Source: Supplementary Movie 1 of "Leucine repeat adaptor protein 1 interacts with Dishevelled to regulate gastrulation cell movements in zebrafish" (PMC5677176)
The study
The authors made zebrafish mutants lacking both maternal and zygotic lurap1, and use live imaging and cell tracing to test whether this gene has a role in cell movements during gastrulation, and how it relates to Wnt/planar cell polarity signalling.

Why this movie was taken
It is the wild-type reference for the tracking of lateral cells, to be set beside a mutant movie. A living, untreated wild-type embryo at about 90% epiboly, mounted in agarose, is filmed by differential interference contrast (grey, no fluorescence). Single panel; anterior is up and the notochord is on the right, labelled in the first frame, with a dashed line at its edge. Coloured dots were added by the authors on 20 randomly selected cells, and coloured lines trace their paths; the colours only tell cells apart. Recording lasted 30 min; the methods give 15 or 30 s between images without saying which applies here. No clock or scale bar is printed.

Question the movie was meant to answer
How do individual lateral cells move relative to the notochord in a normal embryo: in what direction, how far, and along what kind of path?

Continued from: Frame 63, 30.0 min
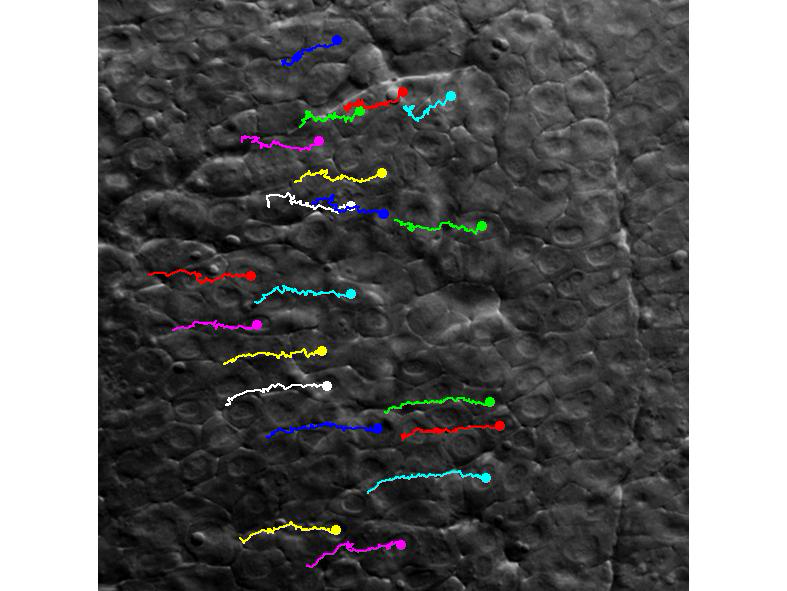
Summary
In the lateral zebrafish gastrula, mesodermal cells move toward the midline as a cohesive sheet while the notochord beside them narrows and lengthens. In other studies, planar cell polarity signalling polarizes the mediolateral intercalation behind these movements [PMC7250581]; no molecules are visible here. The first 1.5 min are a held image. Medial movement is established by about 3 min, posterior cells lead by 5–7 min, and anterior cells contribute more from about 14 min. The lead then passes between cells, with pauses, turns and occasional steps back, so individual traction or neighbour resistance probably fluctuates around a shared medial bias.

By 30 min all 20 tracked cells have moved medially. The notochord edge has also moved, by about one cell width anteriorly and over one and a half farther back, partly because the notochord's flank narrows: a body at its border and one deeper inside come about twice as close. Cell travel therefore overstates how much the gap to the edge closes. The visible notochord lengthens by roughly a quarter, its anterior and posterior parts separating almost throughout, and the tissue just beside the edge by somewhat less. The tracked lateral group keeps its head-to-tail length, so extension is concentrated near the axis. The posterior medial pair changes order repeatedly but ends in its starting order, showing alternating advance. No intercalation is seen directly. Cells dome up and flatten throughout, with no confirmed division.

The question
Normal lateral cells move predominantly medially, most with a slight anterior component. They travel about one to two cell widths anteriorly and up to about three posteriorly. Posterior and mid-lateral paths are fairly straight, except the posteriormost cell's; anterior ones are more jagged. Comparing 0.0 with 30.0 min shows this, and 7.3, 16.5 and 23.2 min show its persistence.

The movie answers direction and path shape clearly, but distance relative to the notochord only partly. After subtracting the edge's own shift, approach is roughly half to just over one cell width for posterior and mid-lateral cells, and less for the most anterior. Absolute distance lacks a scale. In the study's mutant movie most of the lateral tissue moves only about half as far and tracks loop and turn more, but that is one embryo against one, and the two views may not match exactly.

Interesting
1. Extension and convergence are divided across the tissue: the notochord lengthens by roughly a quarter in 30 min, the effect fades within a few cells of its edge, and the lateral cells mainly converge. The edge also becomes less wavy, mostly by about 13–19 min. Intercalation, cell shape change or both could lengthen the notochord; a regular notochord boundary is linked to mediolateral polarity and extension in other zebrafish work [PMC5882663]. Confidence is high for the regional difference, moderate for straightening, low for the cause. Membrane and myosin imaging with cell-by-cell neighbour tracking, and laser cuts along the edge, would test it.

2. Posterior cells travel farther and mostly straighter than anterior ones. Polarity, adhesion or substrate may differ along the axis; simple rotation of the field does not fit the head-to-tail displacements, although rolling of a curved embryo could contribute. Earlier lateral mesendoderm cells alternate straight runs with slow, bleb-rich tumbles [PMC5010735], and the pauses and turns here might be similar. Confidence is high for the track difference, low for the cause. Tracking more cells in several embryos, with labelled protrusions, would test it.

3. Rounded bulges appear and vanish within minutes, especially between tracked cells and the notochord. They may be blebs, or cells moving between depths; focus change is an alternative. Confidence is moderate that most are not divisions. Fast volumetric imaging of membrane, F-actin and chromatin, with myosin inhibition, would separate these.

